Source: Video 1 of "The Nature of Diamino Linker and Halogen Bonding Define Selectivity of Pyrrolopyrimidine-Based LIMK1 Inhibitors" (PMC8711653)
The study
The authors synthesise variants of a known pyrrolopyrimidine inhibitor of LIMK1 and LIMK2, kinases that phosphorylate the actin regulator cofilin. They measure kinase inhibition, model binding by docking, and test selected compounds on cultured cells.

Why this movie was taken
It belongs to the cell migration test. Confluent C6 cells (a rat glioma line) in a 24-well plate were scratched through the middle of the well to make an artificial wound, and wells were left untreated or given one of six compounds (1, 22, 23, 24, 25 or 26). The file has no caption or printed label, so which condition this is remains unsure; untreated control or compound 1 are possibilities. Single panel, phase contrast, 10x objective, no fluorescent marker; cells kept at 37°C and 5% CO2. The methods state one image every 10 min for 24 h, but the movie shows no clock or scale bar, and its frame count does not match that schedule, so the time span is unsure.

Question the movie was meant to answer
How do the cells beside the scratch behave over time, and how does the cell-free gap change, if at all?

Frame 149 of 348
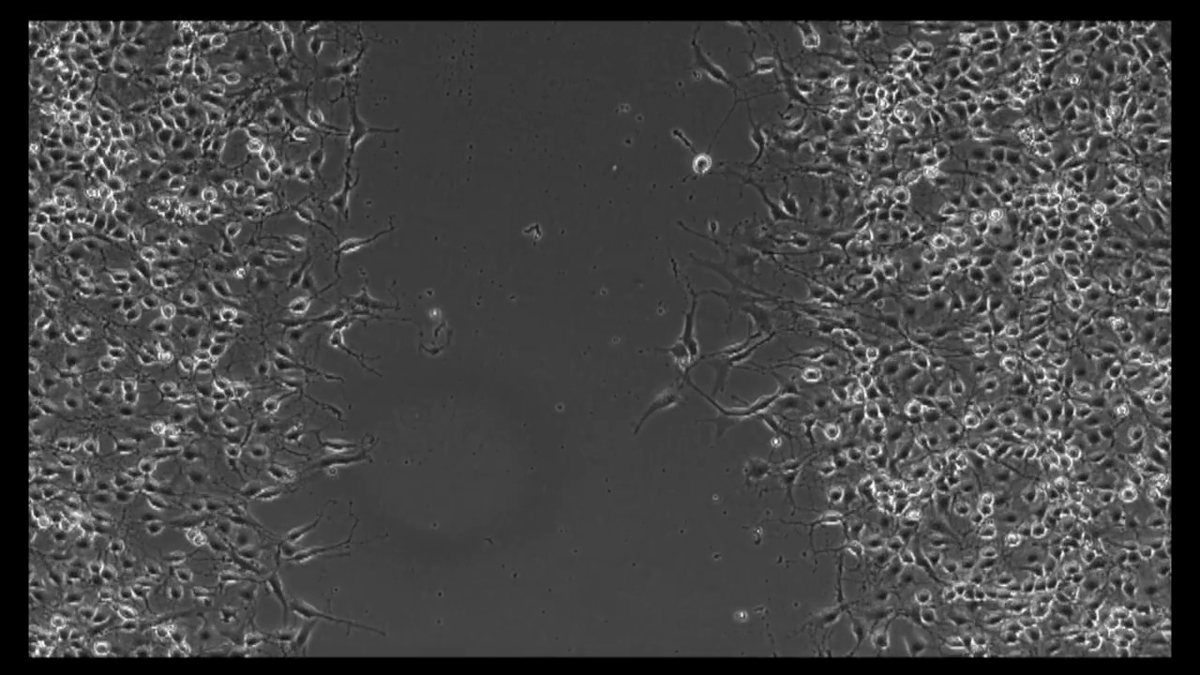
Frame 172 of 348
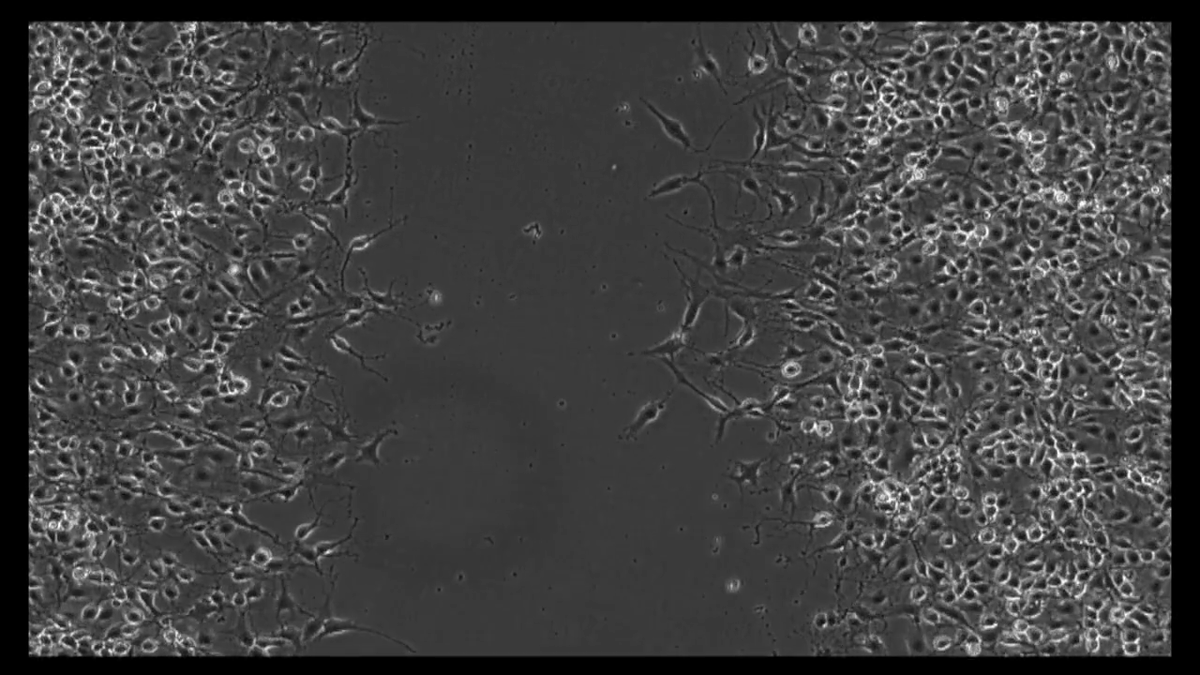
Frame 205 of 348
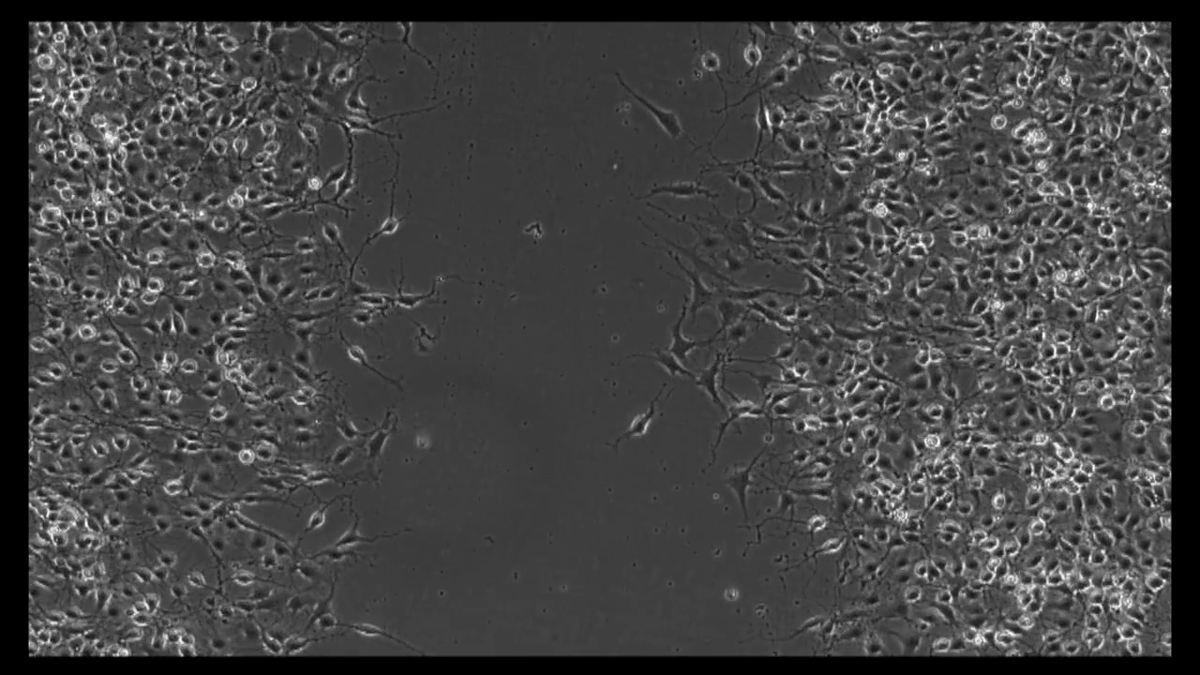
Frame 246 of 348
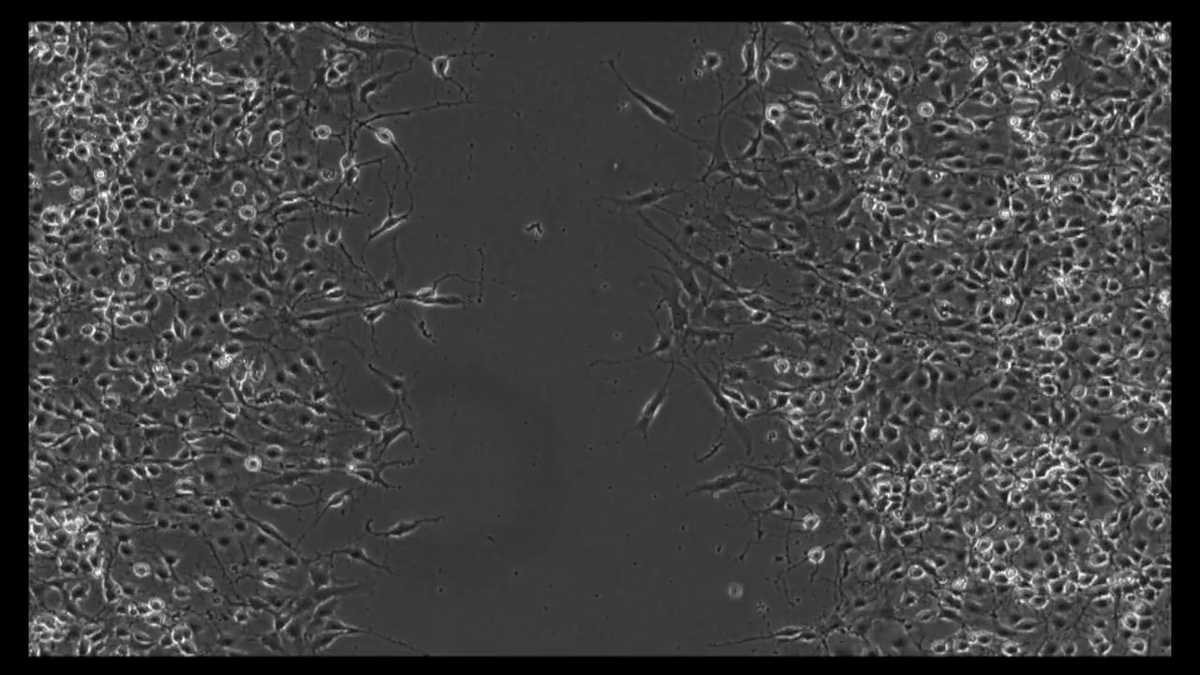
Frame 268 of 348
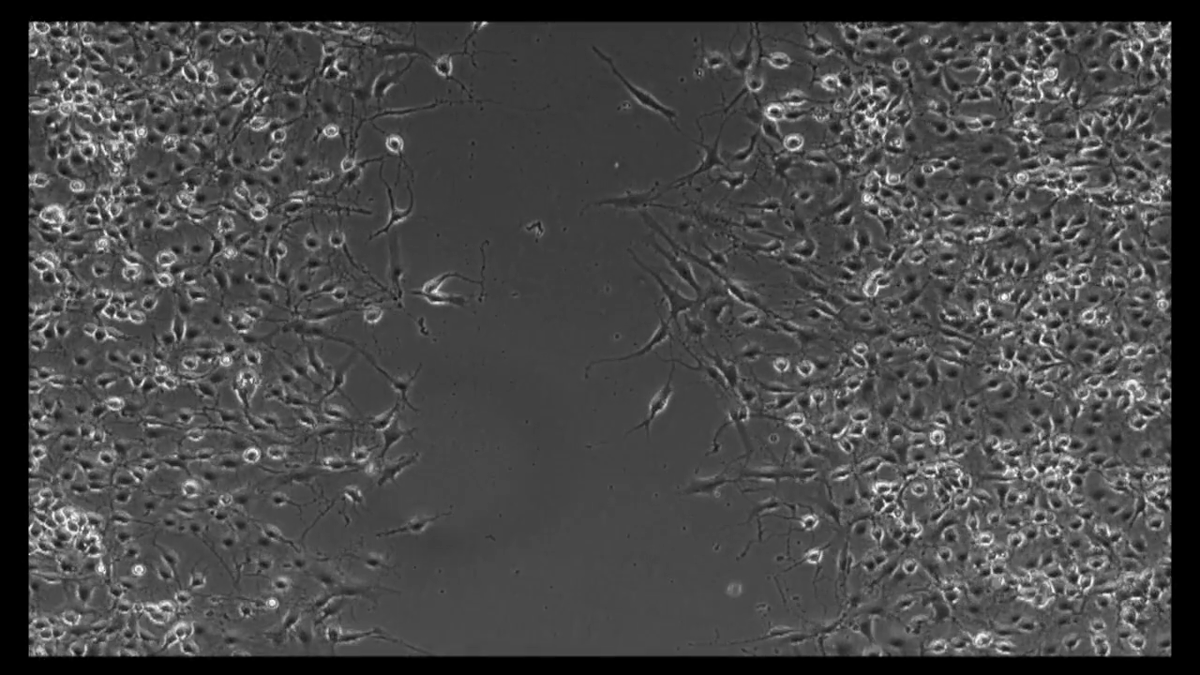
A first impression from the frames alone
Cells at the front stay rounded for very different times, from quick division to no outcome. Seen: the second leader goes from sphere to pair within a few frames after 149, and an upper-right spindle does so between about 328 and 335. A left-edge sphere lasts from about 258 to 300 before becoming a doublet. The former free spindle stays a single sphere from about 287 to the end, while another rounded cell simply respreads. Established: cells round for mitosis, but weak adhesion or injury also rounds them, and LIMK inhibition has been linked to spindle defects in other cells. Inference: some cells may be delayed in mitosis, while others round without entering it. If this well was treated, mitotic delay would confound the migration readout.

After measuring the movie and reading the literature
Some glioma cells stay round for hours
In one unlabelled, probably LIMK-inhibitor-treated well, 7 of 14 scored rat glioma cell divisions came after an hour or more of rounding, against 0 of 26 in the likely untreated well, and it is untested whether this is stalled division or just poor spreading.

The deciding test, a DNA or mitotic marker in labelled matched wells, cannot be run on these files; the cause below is therefore inference.

The movie's clock can be recovered: 348 frames contain 145 distinct images, exactly one per 10 min for 24 h.

The reader's cells are real. The second right-hand leader goes from spread to pair in about 20 min and an upper-right spindle in about 30 min. The left-edge cell is bright for about 4 h, compact for perhaps the last two, then divides into daughters that stay round. The lone right-hand cell rounds near frame 278 and is still single, with a tail, at the end.

Measured by how long a complete halo precedes cleavage, 7 of 14 main-movie divisions took an hour or more, against 0 of 26 in Video7 (probably DMSO), 2 of 18 in Video3 and 5 of 24 in Video4. My sampling favoured long cases in the main movie; with matched ranking it is 5 of 11, which keeps the contrast with Video7 but leaves those with Videos 3 and 4 weak. An earlier template measure found no excess, but failed on obvious long cases. Daughters also kept their halo longer than in Videos 3 and 7.

Roundness here is not a clean sign of mitosis. The whole sheet is refractile in the first image, as in Video2 and in Figure 3's compound 1 and 22 panels. Two elongated cells retract into round bodies without dividing, and in 2 of 14 divisions the cell tightens only shortly before cleavage. I therefore lean, at about 50%, to poor interphase spreading with a short mitosis inside it.

Three findings go against me. The refractility gap narrows by 24 h, while 6 of 8 later divisions are long against 1 of 6 earlier; compact spheres roughly double in number in the main movie and Video2 only; and at least three cells stay compact for over an hour and then divide. True delay in a subset remains possible at about 0.3. Batch differences between plates cannot be excluded, with one unlabelled field per condition.

The paper's passages and Figure 3 report velocity only. The nearest paper opened, a review, already states that LIMK1 inhibition delays metaphase-to-anaphase, and spindle defects under LIMK inhibitors are published. What remains new is the timing in this movie. Practically, cell shape that differs from other wells from the first image complicates reading the wound purely as migration.

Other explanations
(a) Mitotic delay in a subset: about 30%. For: the three counts listed as 'against' above; LIMK inhibition is reported to disturb spindles and delay metaphase-anaphase. Against: fast mitoses late in the same well, refractile sheet from image 1, slow respreading; no DNA marker.
(b) Dying or detaching cells: explains some non-dividing spheres (blebbing then shrinking bright bodies in main and Videos 3 and 7) and may explain the rise in sphere counts; cannot explain spheres that divide.
(c) Batch, density or handling difference between plates: about 15%. Videos 1 and 2 resemble each other at image 1 and differ from 3, 4, 7; one unlabelled field per well, so drug and batch cannot be separated.
(d) Selection of divisions in main: inflates the effect (7/14 falls to 5/11) but does not remove the contrast with Video7.
(e) Repeated frames: excluded; long cases span 15-44 real images.

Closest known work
Nearest: PMC10000741 (opened by keyword), a review stating that inhibiting LIMK1 activity in mitosis delays metaphase-to-anaphase and disturbs spindle positioning. Same: slow division under LIMK inhibition, if that is what this is. Differs: not C6, not a scratch assay, not these compounds.
PMC4770715 (opened by keyword): LIMK inhibitor causes dose-dependent spindle defects in fixed A549 cells; no rounding times in the passages read.
PMC3958508 (opened by keyword): LIMK inhibitor BMS-5 fragments centrosomes; ROCK inhibitors bypass the spindle checkpoint.
PMC7614879 (search abstract only): cell-substrate interaction and respreading after mitosis.
Left as new: only the timing of rounding before and after division in this C6 wound movie, and its spread from 20 min to hours. No such measurement was found in 4 searches.

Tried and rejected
Ring-pair linking found too few divisions. First doublet search gave no output, probably a timeout. Ring-plus-doublet ranking lost true divisions and favours prior rings. Ring-template durations gave main median 1 and 1/14 at 1 h or longer, with no Fisher difference from any well; this went against the claim, but the measure scored obvious hours-long spheres as 0-5 images, so it was judged invalid. Outline aspect did not separate the dividing left-edge sphere from the lone sphere. Bright tracks of 2.5 h or longer, 42 main, 14 Video3, 11 Video7, include dying cells and neighbours. Long bright singles also occur in the likely DMSO well, for example images 37-105.

